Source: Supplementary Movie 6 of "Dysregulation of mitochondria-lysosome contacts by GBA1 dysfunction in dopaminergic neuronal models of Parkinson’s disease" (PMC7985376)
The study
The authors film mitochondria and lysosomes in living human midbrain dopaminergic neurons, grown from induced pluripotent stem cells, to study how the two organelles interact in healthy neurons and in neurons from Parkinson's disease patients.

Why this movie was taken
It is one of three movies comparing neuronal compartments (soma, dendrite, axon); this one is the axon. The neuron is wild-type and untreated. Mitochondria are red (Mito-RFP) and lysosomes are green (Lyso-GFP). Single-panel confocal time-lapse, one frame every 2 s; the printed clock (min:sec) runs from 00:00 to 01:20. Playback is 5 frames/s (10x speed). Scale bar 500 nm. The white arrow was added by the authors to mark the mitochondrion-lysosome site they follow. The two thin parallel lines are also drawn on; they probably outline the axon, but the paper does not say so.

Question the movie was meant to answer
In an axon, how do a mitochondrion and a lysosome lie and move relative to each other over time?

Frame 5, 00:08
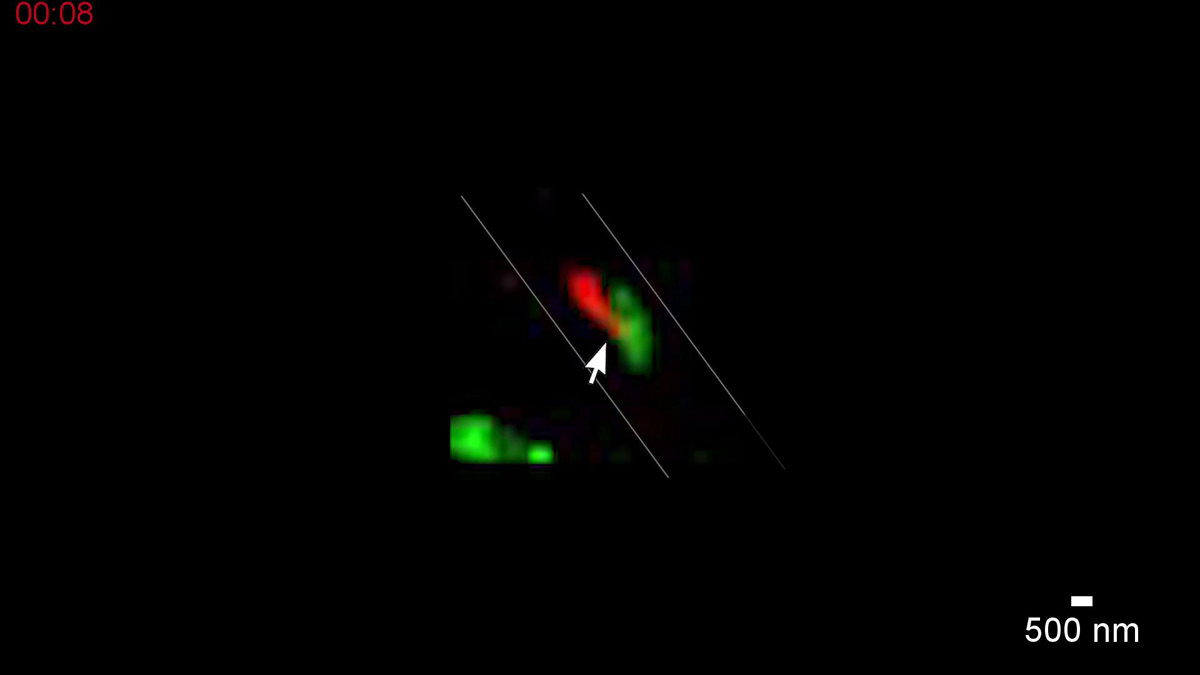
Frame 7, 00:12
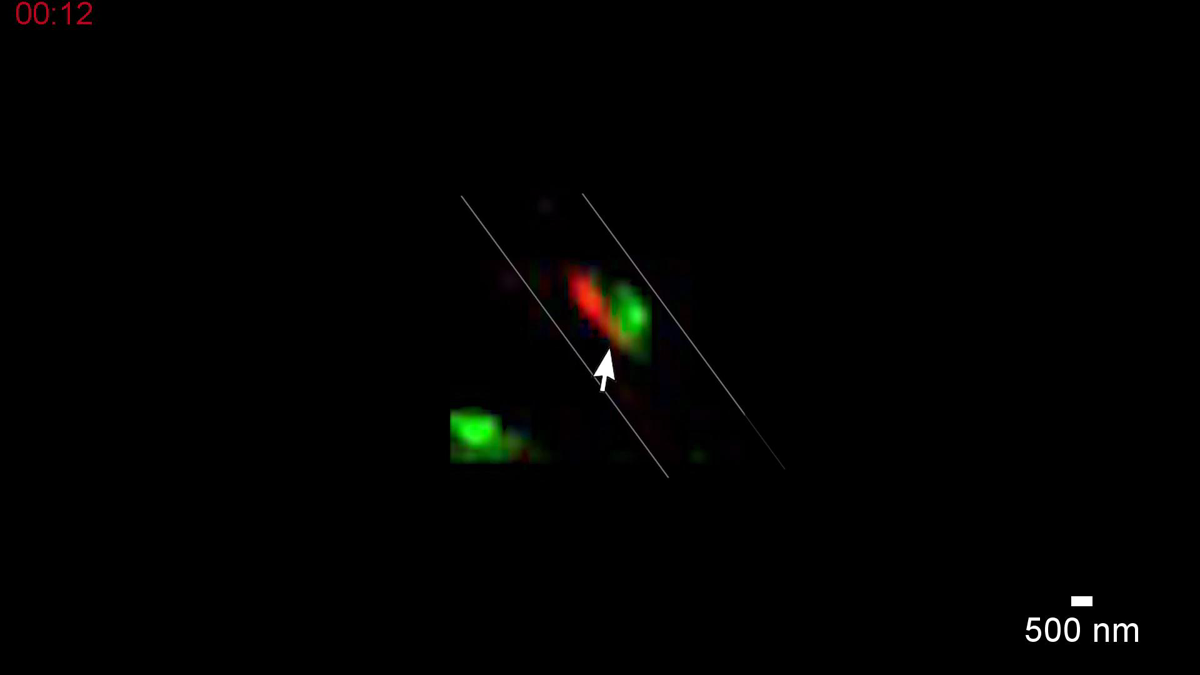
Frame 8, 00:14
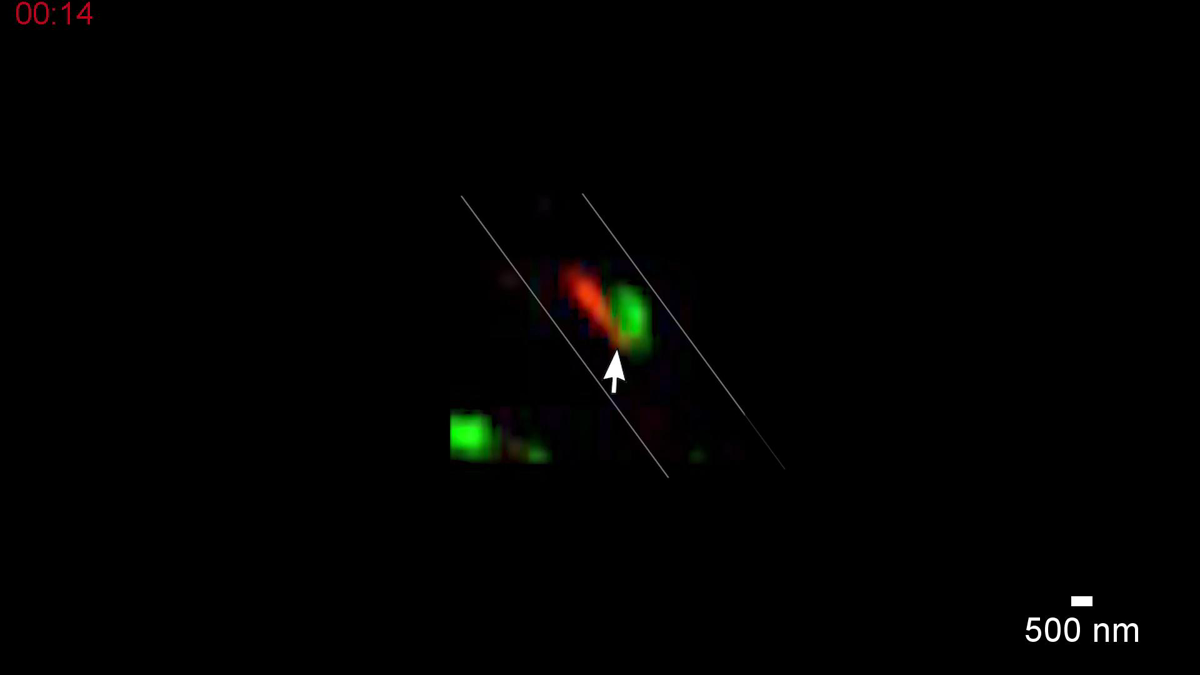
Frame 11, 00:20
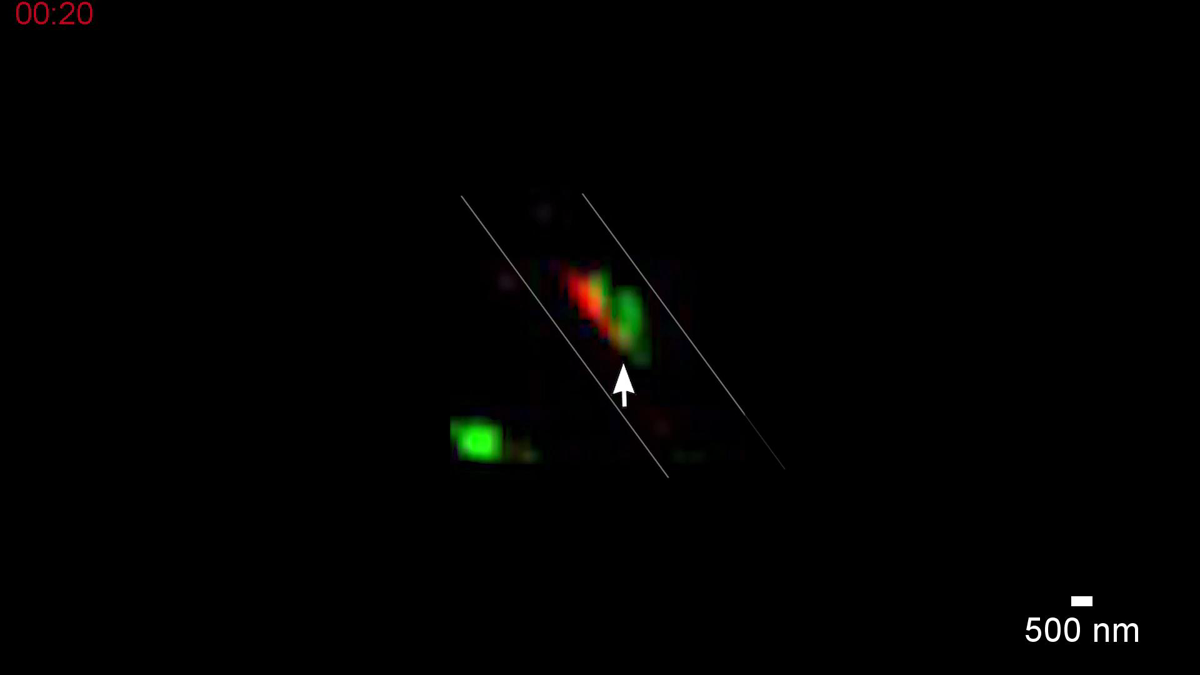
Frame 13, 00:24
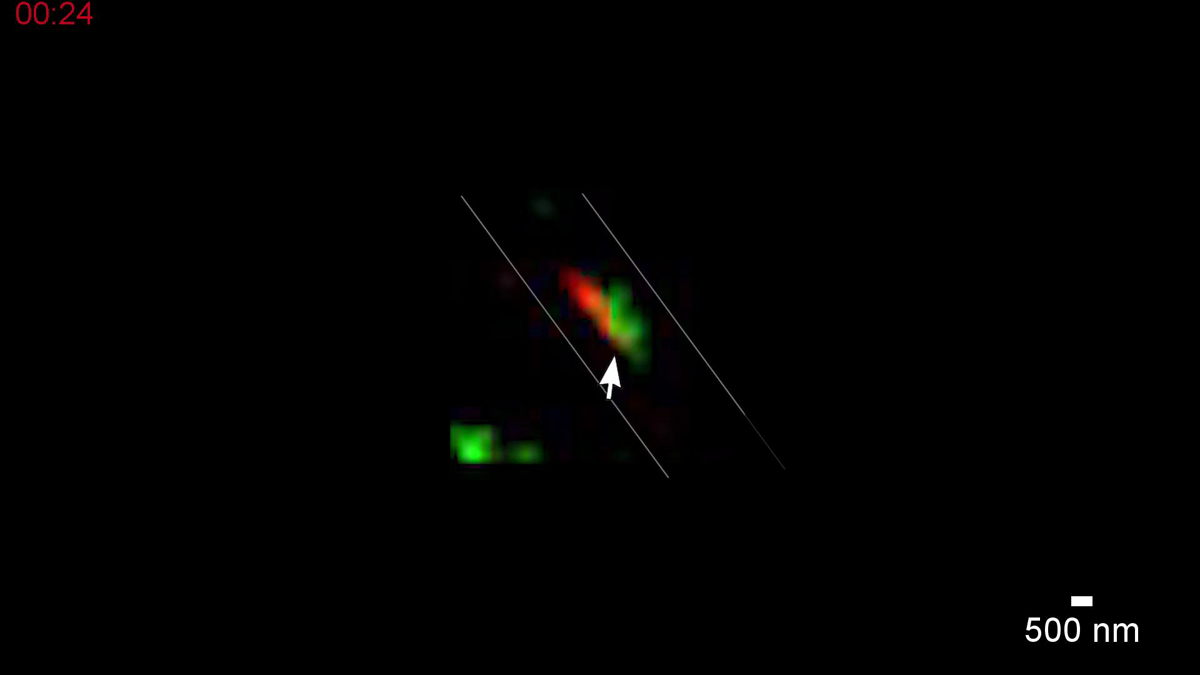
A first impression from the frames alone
The mitochondrial tip extends along the lysosome and withdraws twice, without leaving it. Frames: the narrow Mito-RFP tip reaches along the Lyso-GFP body and stays extended from about 00:08 to 00:26. The rod is short at 00:28-00:32. A thin strip reaches along the lysosome again at 00:34-00:42 and is mostly gone by 00:44. A smaller mixed strip is present at 01:20. The lysosome's outer end stays within roughly half to three quarters of a micrometre, so the tip moves relative to a partner that is nearly in place. Established: motors can pull thin tubules from mitochondria, and the tubules can recoil when released. Inference: a motor at the tip, or lysosomal membrane holding it, may draw out a tubule that repeatedly recoils, so the contact would be a sliding attachment rather than a fixed one. Two cycles in one pair cannot show regularity, and tilt in depth could mimic length change.

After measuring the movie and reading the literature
Mitochondrion's faint end shortens beside a lysosome
In one human axon, a mitochondrion shortened twice in 80 seconds beside a lysosome; only the second shortening was clearly its end pulling back, and nothing shows that the lysosome caused it.

This concerns one mitochondrion and one lysosome in one axon. What makes the mitochondrion change length is untested: that would need volume imaging, motor inhibition and mitochondria without lysosomes.

The mitochondrion is a rod about 2 µm long whose lower end dims into a tail beside the lysosome. The first reader saw this tip extend and withdraw twice. Both shortenings are in the pixels: 2.39 µm at 8-26 s, 1.94 µm at 28 s, 2.19 µm at 34-40 s and 1.91 µm afterwards. The tail's share of red falls and returns likewise. A lone lysosome shows too little red to produce the tail, and the arrow mask makes no difference.

Only one of the two is clearly the tip pulling back. At 26-28 s the body moves 0.51 µm towards the tip and the lysosome shifts 0.32 µm the same way. The tip is nearly still at the two lower thresholds and moves forward at the highest; it does not withdraw comparably at any. The 28 and 30 s frames are one image. At 40-44 s the tip does withdraw, by 0.35-0.43 µm at all three thresholds, while the back end stays put. These steps are about two native pixels, and one optical plane cannot rule out tilt.

The lysosome is not a fixed partner, and tip and lysosome centre do not move together at 4-40 s (r = -0.08 to -0.30). That speaks against a fixed attachment but leaves sliding contact possible. In Fig. 2a the mitochondrion is longest by eye at 154 s, after the marked untethering. Against my reading, a tail first appears there as contact begins, and length change is concentrated at the lysosome side.

The only comparable rod in five other movies, in a dendrite, varies in length at least as much by the same measure (SD 0.19 against 0.14 µm), although neighbours overlap it. I had first called it compact by eye; the measurement corrected that. So the size of change is not special to this pair.

The source passages and figures read show the pair as a lasting contact and do not discuss its length. Mitochondrial tails that extend and retract are established, and a thin extension during lysosome contact has been imaged. What remains is one further example, in a human axon, with its cause unknown.

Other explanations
1. Tilt or focus in one optical plane, no true length change (0.2). For: red total dips 339 to 314 and recovers to 337 around 28 s; length correlates with total red, r = 0.76. Against: 0.35-0.43 µm tip withdrawal with fixed back end, though tilt could still give part of this. Not testable without z-stacks.
2. Lysosome-held, motor-pulled tubule that recoils (0.1). For: tail overlaps lysosome; tail share vs overlap r = 0.55, partly built in; tail first seen at contact. Against: during 4-40 s tip and lysosome centre do not move together (r = -0.08 to -0.30 over three thresholds), and tip-to-lysosome distance varies more (237-272 nm SD) than tip position itself (92-143 nm); Fig. 2a at 154 s. A long lysosome could slide while still touching, so this is against a fixed attachment, not against contact.
3. Crosstalk, arrow or codec artefact (0.05). Against: lone lysosome and mask test.

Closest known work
Nearest: PMC10998583 (passages opened): tail-like tubules extend from mitochondria and can retract instead of dividing. Same: body-tail form, extension and retrieval. Differs: cell lines, no lysosomal partner in passages read. 
PMC7478960 (passages opened): KIF5B-driven tubules extend and retract; Cos-7 and other lines, ER contacts. 
PMC5670236 (passages opened): mitochondrion bound to lysosomes, thin ~90 nm intermediate during transfer between two; U2OS. 
PMC7985376 (source, opened): same pair, length not discussed. 
Left as new: only the setting, one such shortening beside a lysosome in a human dopaminergic axon.

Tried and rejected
Two clean tip withdrawals: rejected, 1 of 2. Tip anchored to the lysosome: positions not coupled. My first description 'dendrite rod stays compact' and its use as a negative control: withdrawn after measurement. My first 'single withdrawal at 40-42 s': at threshold 50 it falls at 42-44 s, so now 40-44 s. Global drift: stationary red spot SD 69 nm, r = -0.18 with body. Frame-to-frame jitter: tip 131, back end 145 nm SD, no larger at the lysosome end. A check end measurements were cut by the window and a check's lone-lysosome box missed it; both replaced.

